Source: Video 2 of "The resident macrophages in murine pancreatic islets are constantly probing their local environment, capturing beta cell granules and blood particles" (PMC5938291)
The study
The authors image resident macrophages in live pancreatic islets explanted from Cx3cr1+/GFP mice, using two-photon microscopy, and study how these cells relate to beta cells and blood vessels.

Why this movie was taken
To illustrate a method for measuring changes in macrophage outline under different glucose conditions. Top row: one macrophage in low glucose (3.8 mmol/l). Bottom row: one in high glucose (25 mmol/l; such data were collected after the first 15 min of exposure). Left, boxed: macrophage GFP (green), maximum projection of 15-25 optical sections 2.5 µm apart; crops are stated as 60 × 60 µm. Middle: computed colour map; the methods describe heat maps of summed frame-to-frame change, but no colour key is shown. Right, appearing later: outline at the first time point (green) over the area accumulated from all frames (magenta), with a computed percentage where 0% means no change from the initial shape. Stacks every 30 s, 31 stacks, 15 min; clock in min:sec. Vessels and beta cells are not shown.

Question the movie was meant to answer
How does the shape of an islet macrophage behave over 15 min, and does it differ between the two glucose concentrations?

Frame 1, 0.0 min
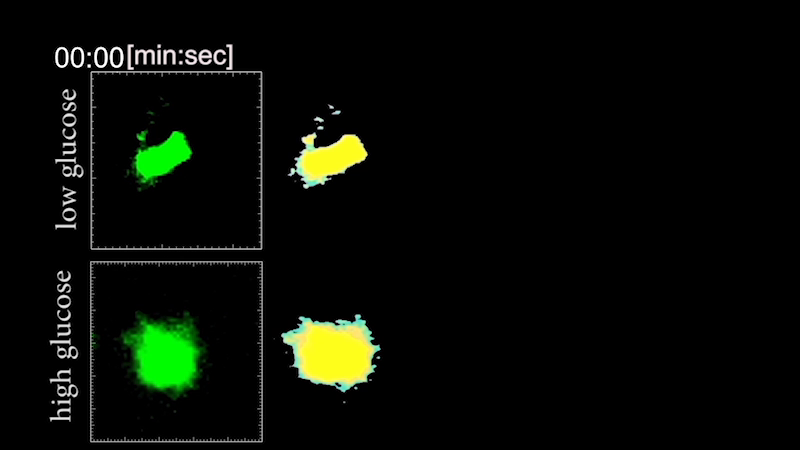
Each row follows one resident islet macrophage, whose cytoplasm is filled with GFP made from the Cx3cr1 locus. In other work, these cells lie in close contact with beta cells and capillaries and clear debris efficiently (PMC8185276), and macrophages elsewhere probe their surroundings with processes that actin extends and withdraws within minutes. Beta cells are largely quiet at 3.8 mmol/l glucose. At 25 mmol/l, glucose metabolism closes their KATP channels, calcium enters, and they release insulin together with ATP, which macrophages can sense through purinergic receptors. The experiment asks whether the macrophage's outline changes differently in these two environments; any glucose effect could be direct or relayed by beta cells.

At this baseline, the low-glucose macrophage has a compact, elongated body, with short irregular protrusions at one end and separate GFP specks beyond them, probably parts of a process too thin to detect along its whole length. The high-glucose macrophage is rounder and fills more of its frame, with a dim, ragged fringe that could be short ruffles or blur in the projection. The unlabelled scale ticks on its frame are about twice as closely spaced as those in the low-glucose frame, so the two rows may not share a magnification: sizes in these notes assume the stated 60 µm crop and are approximate, and size comparisons between the cells are less secure. These are different cells, and the second has already had about 15 min in high glucose, so their shapes alone do not reveal a glucose effect. No movement can be judged yet, and the computed map's rim, without a key, does not establish any.

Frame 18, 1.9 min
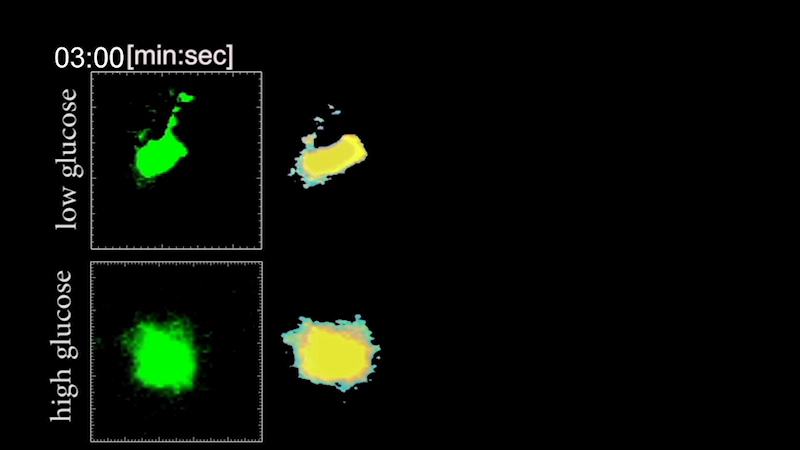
By 3 min on the movie clock, the low-glucose macrophage has sent out a long process from its smooth end, away from the short protrusions it had at the start. The process appears as a bud by 1 min, lengthens behind a swollen tip, and is then drawn into a thin, beaded strand that also swings to a new angle. It reaches roughly 13 µm in about 2 min, a speed consistent with actin-driven extension. As it grows, that end of the body narrows while the opposite end stays put, so the cell probably feeds cytoplasm into the process from an anchored body. Microglia survey their tissue with similar bulb-tipped processes, but its target here is unknown because beta cells and vessels are unlabelled.

The high-glucose macrophage keeps its rounded body; its fringe only flickers, and no comparable process appears. One cell per condition cannot assign this difference to glucose. The computed map still has the starting outline, so it does not show the new process.

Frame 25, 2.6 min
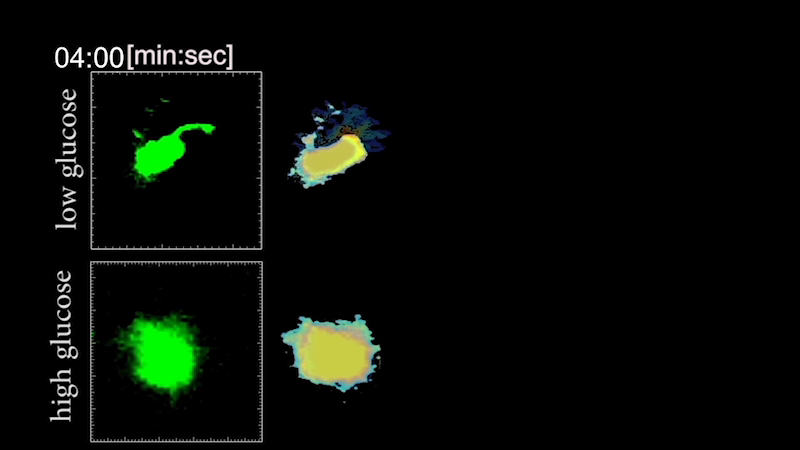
The low-glucose macrophage redirects its process instead of extending it further. Between 3 and 4 min on the clock, the beaded strand becomes a continuous arm, first hooked near its tip, then arched out past the opposite side of the cell's active end. The tip moves roughly 15 µm sideways while the arm stays about as long or slightly shorter, so it probably pivoted. Most of the swing fits within about 30 s, faster than actin polymerization alone would usually push a tip, so bending of the shaft or actomyosin contraction is plausible. Rapid retraction and replacement between stacks remains possible. The arm's base also shifts along the body, whose far end stays put, supporting an anchored cell sweeping its surroundings.

The high-glucose macrophage keeps its body and only its fringe flickers. A faint fan appearing on the low-glucose map is consistent with sweeping, but it may include later time points.

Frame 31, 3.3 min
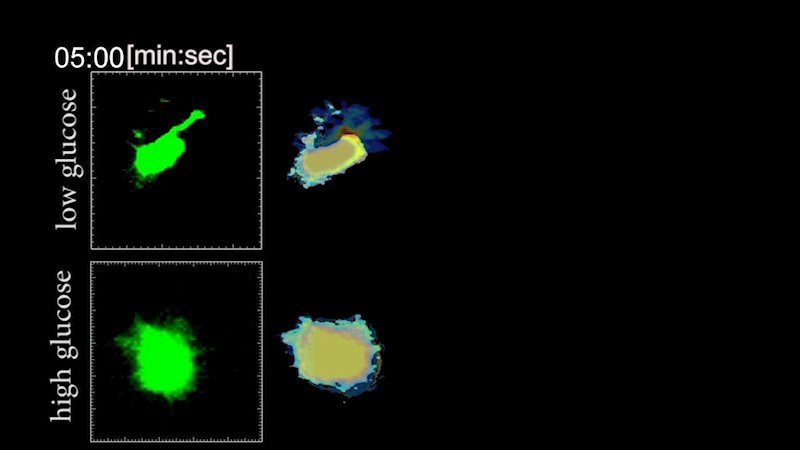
The low-glucose macrophage swings its arm partway back over ground it has just swept. By 5 min on the clock the arched arm has straightened, and its tip, again swollen, has moved about 7-8 µm toward the side it came from. The arm remains roughly 11-13 µm long, which favours bending and re-straightening of a persistent shaft over growth of a new one. Actomyosin tension or release from a contact could drive this, though replacement between stacks is still possible. Reversing direction suggests local searching rather than commitment to a target, and the anchored body shows no migration. The arm looks unchanged at 4:30, but so does the other cell, so this may be a repeated image, not a pause.

The high-glucose macrophage stays rounded; its edge opposite the most ragged fringe shifts outward by only 1-3 µm, which could be slight spreading or tissue drift. The maps intensify even while both cell images are unchanged, so this fade-in does not time new movement.

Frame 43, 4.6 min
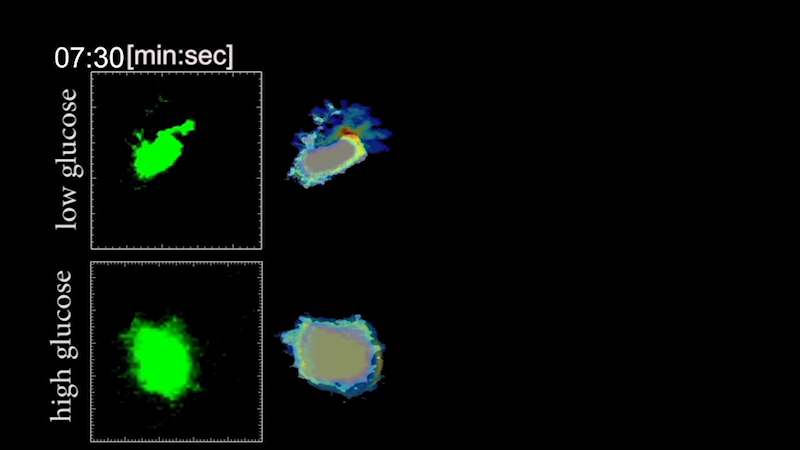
The low-glucose macrophage sweeps its process right across its active end and then redeploys to the other side, still without moving its body. From 5:00 the tip travels about 8-9 µm away from where it had pointed, with the arm upright and its end spread sideways. It then reaches about 10 µm further toward the short protrusions as a thin, beaded strand. Next, a thicker, kinked arm points back toward the starting side, its tip roughly 17 µm away.

That last jump happens between adjacent images, so the strand probably withdrew as another arm extended, although a rapid swing is possible. This weakens the case for one persistent shaft. Either way, repeated visits to the same ground fit local surveillance. Images again repeat while the clock advances, so neither exact speed nor a final pause can be inferred.

The high-glucose macrophage is not wholly still. Its edge opposite the ragged fringe dips back at 5:30 but by 6:30 stands about 3 µm beyond its starting position, and the body has become slightly oval, its length-to-width ratio rising from about 1.1 at the start to 1.3. Part of the shift is drift, but elongation cannot be produced by drift in the plane, so slight reshaping is likely; a small tilt or focus change remains possible.

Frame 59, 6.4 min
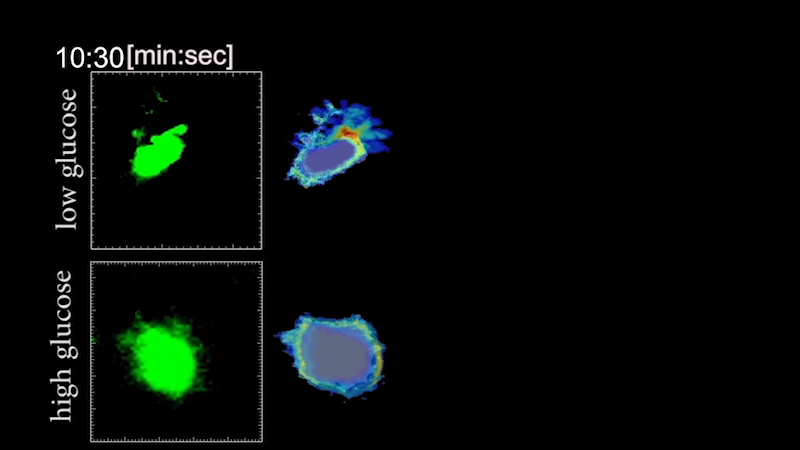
The low-glucose macrophage keeps relocating its process around its active end, then draws most of it back toward the body. By 7:30 the arm lengthens and arches about 6 µm further out. By 8:00 a shorter, tapered arm leaves a different corner of the body, its base displaced by roughly 10 µm while its tip moves only about 4-5 µm. By 9:00 a swollen-tipped arm projects from between those two corners, by 9:30 a thin arm again lies along the original side, and by 10:30 only a short, thick stub projects.

The base jump by 8:00 suggests actin-driven extension at one site paired with withdrawal at another, rather than pivoting about a fixed base. The base then returns in steps of only 3-4 µm, which also fits one process sliding along the edge, so the cell may use both. The thickening stub probably reflects cytoplasm returning to the body, which stays anchored. Some time points are not shown, so pauses cannot be inferred.

The high-glucose macrophage sends out no long process, but its blunt edge reaches about 4 µm beyond its starting position around 7:30-9:00 and then eases back by 1-2 µm, while the opposite edge shifts only about 1 µm. The body remains slightly oval, so this is probably slow spreading and partial withdrawal on top of drift. The maps only change tint, adding no evidence of movement.

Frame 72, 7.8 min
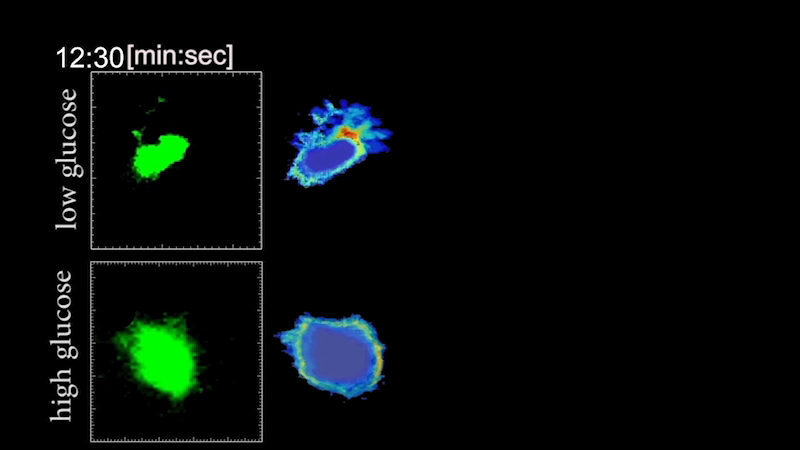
The low-glucose macrophage redeploys its remaining short process once more, then absorbs it into the body. By 11:00 the stub seen at 10:30, which lay along the starting side, has given way to an upright, bulb-tipped arm about 6 µm long, with its tip some 5 µm nearer the short protrusions. By 12:00 the tip has bent about 3-4 µm further that way and has a slightly dark centre, perhaps a curled end or a ruffle closing around fluid, though it is too small to tell. In the next image, with the clock still at 12:00, the arm is gone and that end of the body is blunt, bulging 1-2 µm outward, and it looks the same at 12:30.

Removal within one imaging step fits actin disassembly with actomyosin contraction returning cytoplasm to the body, though the arm could also have thinned below detection. The far end remains anchored, so the cell has retracted a probe without migrating. The 11:00 and 11:30 images look repeated.

The high-glucose macrophage still extends no long process. Its body stays mildly oval, with a length-to-width ratio of about 1.3-1.4, and its fringed side moves in and out by 1-3 µm.

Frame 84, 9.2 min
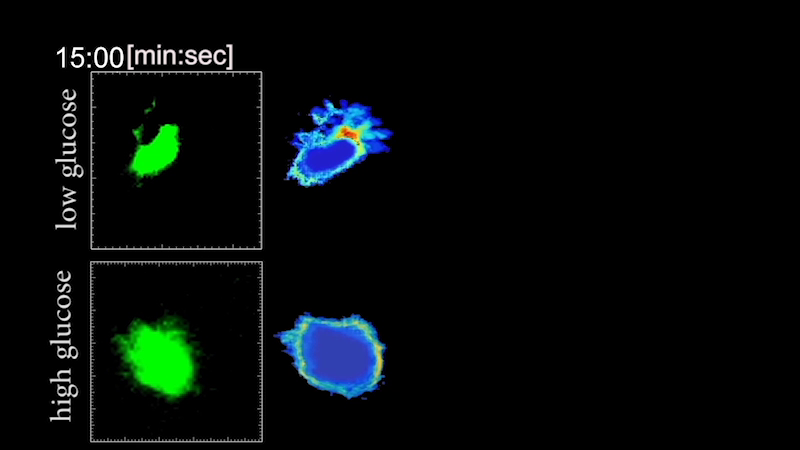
The low-glucose macrophage resumes probing soon after withdrawing its arm, so that withdrawal was a pause between probes rather than the end of its activity. By 13:00 on the clock the blunt active end has sharpened into a 2 µm point toward the starting side, changing little through 14:00. By 14:30 that point is gone and a short, broad, blunt lobe, slightly undercut on one side, stands upright nearby. By 15:00 the undercut has filled out and the whole end curves that way, its former flank drawn in by about 4-5 µm. Cytoplasm has probably flowed in behind new actin growth while cortical contraction emptied the old side. The far end shifts only 1-2 µm, so the body bends without clear migration. The specks beyond the short protrusions join into a faint strand about 7 µm long at 13:00-14:30, supporting the idea that they belong to a process too thin to detect throughout.

The high-glucose macrophage ends without a long process, its edge and fringe still varying by 1-3 µm, but its body is slightly more elongated than at the start. The maps match this contrast, fan versus rim, but these are two individual cells, so glucose remains only one possible cause.

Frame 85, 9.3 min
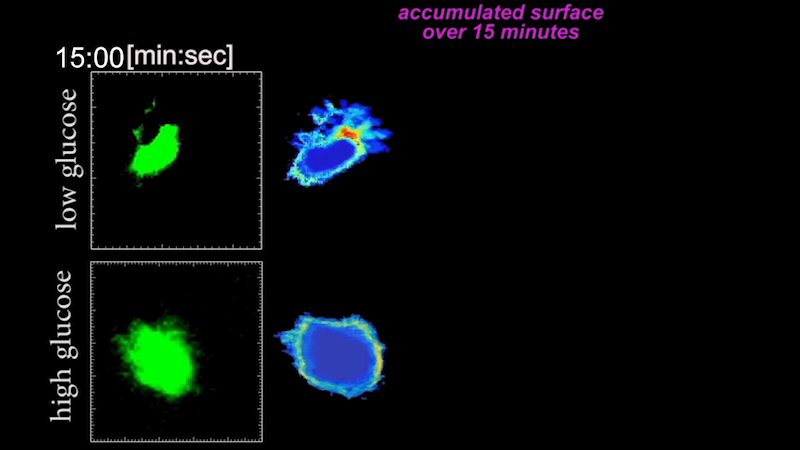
Neither macrophage changes shape here: the clock stays at 15:00 and both cells hold their final outlines, so this stillness is the end of the recording and not a rest from probing. Only the heading for the accumulated surface has appeared, with no outline or percentage under it yet.

That measure will ask how much tissue each cell touched at any time in 15 min. For a macrophage anchored among other cells, this is a reasonable stand-in for the territory it surveys. It will count ground visited once the same as ground visited repeatedly, so the low-glucose cell's return sweeps will add little, and the order of extension and withdrawal will be lost. The high-glucose cell's 1-4 µm edge shifts, whether from ruffling, its slight elongation or tissue drift, will also add area. In the low-glucose map, a distinct patch sits where processes left the body, probably marking repeated extension and withdrawal there, though the map has no key.

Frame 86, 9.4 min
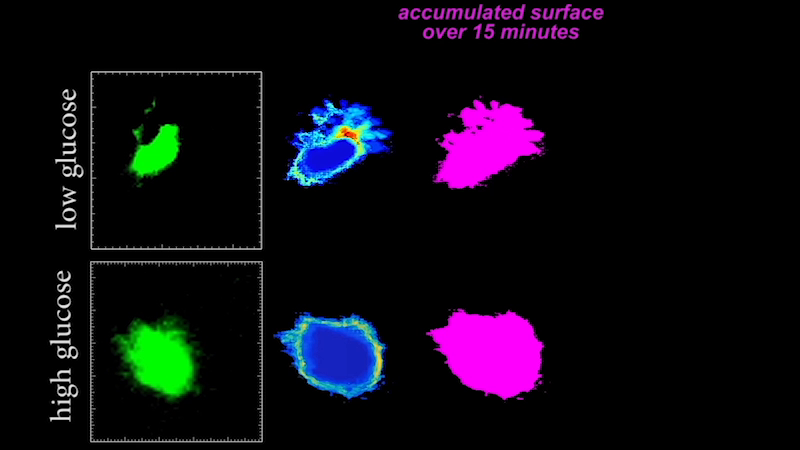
Neither macrophage moves here; its whole 15 min of movement is now collapsed into one area. The low-glucose macrophage surveyed in one direction: its territory fans out from the active end, while the opposite end and long flank stay close to the body. This fits anchored cytoplasm with processes sent repeatedly from one pole. The fan is nearly continuous because successive arms, each thin, swept different paths between visits. Small unfilled gaps remain toward the short protrusions, where the cell either never reached or its processes were too thin to detect.

The high-glucose macrophage leaves a compact, rounded territory resembling its body plus fringe, as expected without long processes. As drawn, it covers about 1.2 times the area of the low-glucose territory, but this cell also began larger in its frame, so only the gain over each starting outline, not yet shown, can compare probing. Its dim fringe, drift and the detection threshold could also enlarge that area. Both territories are stretched sideways by about a third relative to the cell images, which makes the fan look broader than it was but does not alter the proportion gained.

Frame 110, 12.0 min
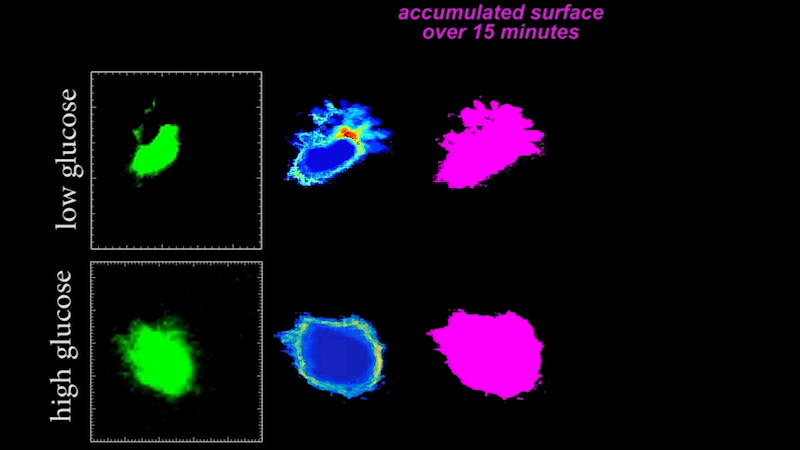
Neither macrophage does anything new here: the recorded 15 min are over, and the cell images, maps and accumulated territories are all unchanged. This hold is part of the presentation, so it says nothing about whether either cell kept probing.

The two territories span similar distances, but the high-glucose one is more completely filled. Most of that area is cell body that was there from the start. Much of the low-glucose territory is instead tissue that its processes visited only briefly.

A larger accumulated area therefore does not mean more active surveillance. Without the starting outline and percentage, neither of which has appeared, these shapes cannot yet show how much each macrophage gained by extending its edge.

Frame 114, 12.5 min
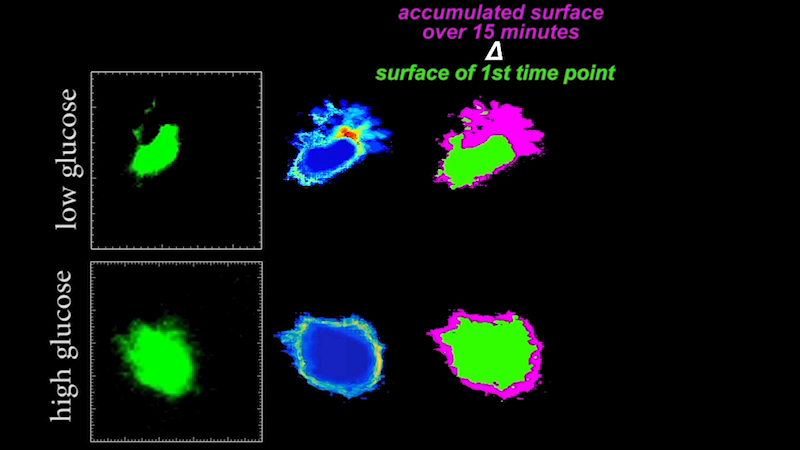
Neither macrophage moves, but adding the starting outlines separates ground each cell gained from ground it already occupied. The low-glucose macrophage made most of its gain at one pole: the fan reaches roughly 10-14 µm beyond the active end and fills the hollow toward the short protrusions, while the opposite end and long flank gained a rim mostly about 1 µm wide and nowhere much over 3 µm. This supports an anchored body surveying mainly with processes. The gained area is clearly larger than the starting area, by about 1.3-1.5 times. The detached specks count as starting surface, while probable thin links between them were missed.

The high-glucose macrophage gained a rim on all sides, about half its starting area. It is mostly 1-4 µm wide and broadest on the blunt side that pushed outward as the cell became oval. Ruffles, drift and threshold flicker in different directions add to this rim, so it could overstate true probing. The cells' different starting sizes also affect any percentage, which has not yet appeared.

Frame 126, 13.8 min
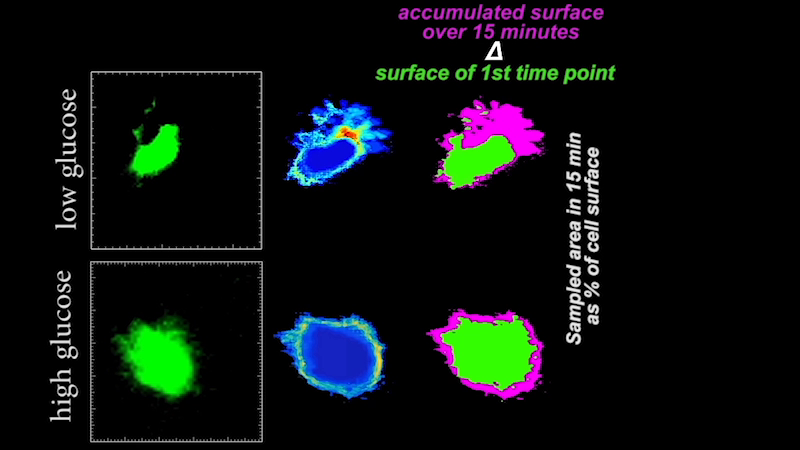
Neither macrophage changes; both cells' images, territories and starting outlines are held, and only the name of the measure has been added, still without values. It expresses sampled area as a percentage of cell surface, which here means the cell's flattened outline, not its plasma membrane.

Dividing by starting size asks how far each macrophage reaches relative to its own body, which suits cells as unequal as these. It does not fully remove the size effect: the same 2 µm of ruffling or drift adds proportionally more to a small, elongated cell than to a large, round one. That would slightly favour the low-glucose macrophage, but its gain lies mostly in a one-sided fan, so real process extension should still dominate its value.

Retraction inside the starting outline adds nothing, and probing up or down through the islet is largely lost in the projection. The percentage will therefore reflect new ground reached sideways, not all of the cell's actin-driven activity.

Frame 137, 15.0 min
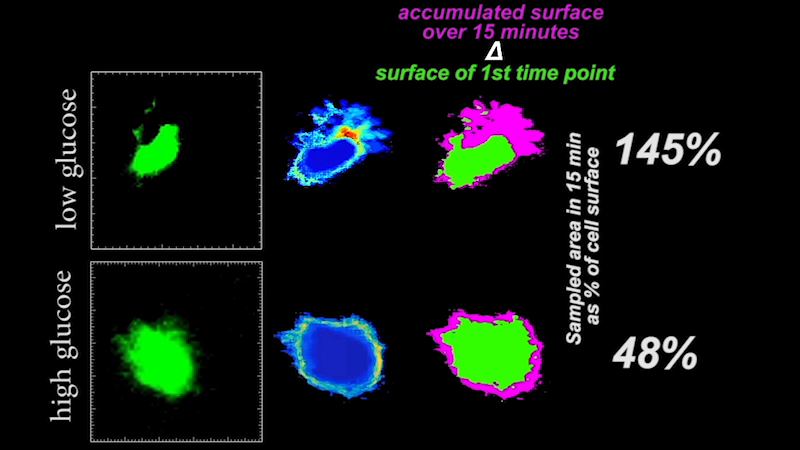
Neither macrophage moves, but the percentages put numbers on the contrast. Since 0% means no change, the low-glucose macrophage reached new ground equal to 145% of its starting outline, and the high-glucose one 48%, in line with the areas drawn.

The roughly threefold gap need not mean three times as much ground covered. As drawn, the high-glucose macrophage began about twice as large, so the low-glucose cell gained about 1.5 times as much area. Even this assumes that both rows share a scale. If their differently spaced, unlabelled ticks mark equal distances, the low-glucose cell is much smaller and gained less in absolute terms, although its body would then be only about 8 µm long, which is small for a macrophage. The stronger contrast is in how they gained it: one repeatedly extended and withdrew processes from an anchored body, the other shifted its edge by a few micrometres and became slightly oval.

If glucose is responsible, ATP released throughout the islet by active beta cells might blunt directed probing, but this is a guess. In microglia, baseline surveillance persists when the ATP-sensing receptor P2Y12 is blocked (PMC5783715), so probing need not depend on ATP cues. One cell per condition, without before-and-after imaging of the same cell or ATP blockade, cannot separate glucose from ordinary differences between macrophages.

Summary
Resident islet macrophages, filled with GFP from the Cx3cr1 locus, lie against beta cells and capillaries in other work (PMC8185276); macrophages elsewhere survey with actin-driven processes.

The low-glucose macrophage kept its body in place and probed from one pole. By 3:00 on the clock it had extended a bulb-tipped process of about 13 µm. It swept this sideways by 4:00, partly back by 5:00, then across its active end. By 8:00 the arm's base had moved about 10 µm, suggesting one arm replaced another; the base then stepped back by 9:30. The arm shortened to a stub by 10:30, was replaced by a short arm by 11:00, vanished around 12:00, and a blunt lobe formed by 14:30-15:00.

The high-glucose macrophage sent out no long process. Its blunt edge moved out by up to 4 µm around 7:30-9:00 and its body became slightly oval (length-to-width about 1.1 to 1.3), partly with drift. Over 15 min, new ground equalled 145% of the starting outline in low glucose and 48% in high. Images often repeated while the clock advanced: only 23 distinct images are shown of the 31 stacks, so exact speeds and pauses are uncertain.

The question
The movie answers this partly. It shows clearly that an islet macrophage can reshape itself within minutes without migrating: the low-glucose cell's process at 5:00 is absent at 0:00, and its far end has scarcely moved at 15:00. The two cells also differ clearly: the final frame shows a one-sided fan (145%) against a narrow rim all round (48%).

It cannot show that glucose causes the difference. There is one cell per condition. As drawn, the high-glucose cell began about twice as large, so the low-glucose cell's gain in area is only about 1.5 times greater, and the rows' unlabelled ticks are spaced differently, so even that depends on an unproven common scale. The percentages do not depend on scale. Drift and detection threshold also affect the rim.

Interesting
1. The low-glucose macrophage probed almost entirely from one pole. Its quiet end may be held by a vessel or beta cell contact, or its active end may face a local signal. The polarity is clear, the cause a guess. Labelling vessels and beta cells, then ablating a contact or puffing ATP on the quiet side, would test this.

2. Its processes were often bulb-tipped and revisited ground from shifting bases. The 7:30-8:00 jump suggests replacing arms, while the smaller steps from 8:00 to 10:30 also fit one process sliding along the edge. Steps of 30 s or more and missing images leave this open. Imaging every few seconds with an F-actin reporter, with Arp2/3, formin or myosin II inhibitors, could separate growth from bending; in microglia, Arp2/3 is needed for surveillance but not for chemotaxis (PMC12993954).

3. The high-glucose macrophage elongated slightly and changed its edge all round, without a long process. It may have switched from process extension to slow edge movement, perhaps through widespread beta cell ATP; confidence is low. Following the same cell through low, high and low glucose, with drift correction, and with apyrase or P2 receptor blockade, would test this.

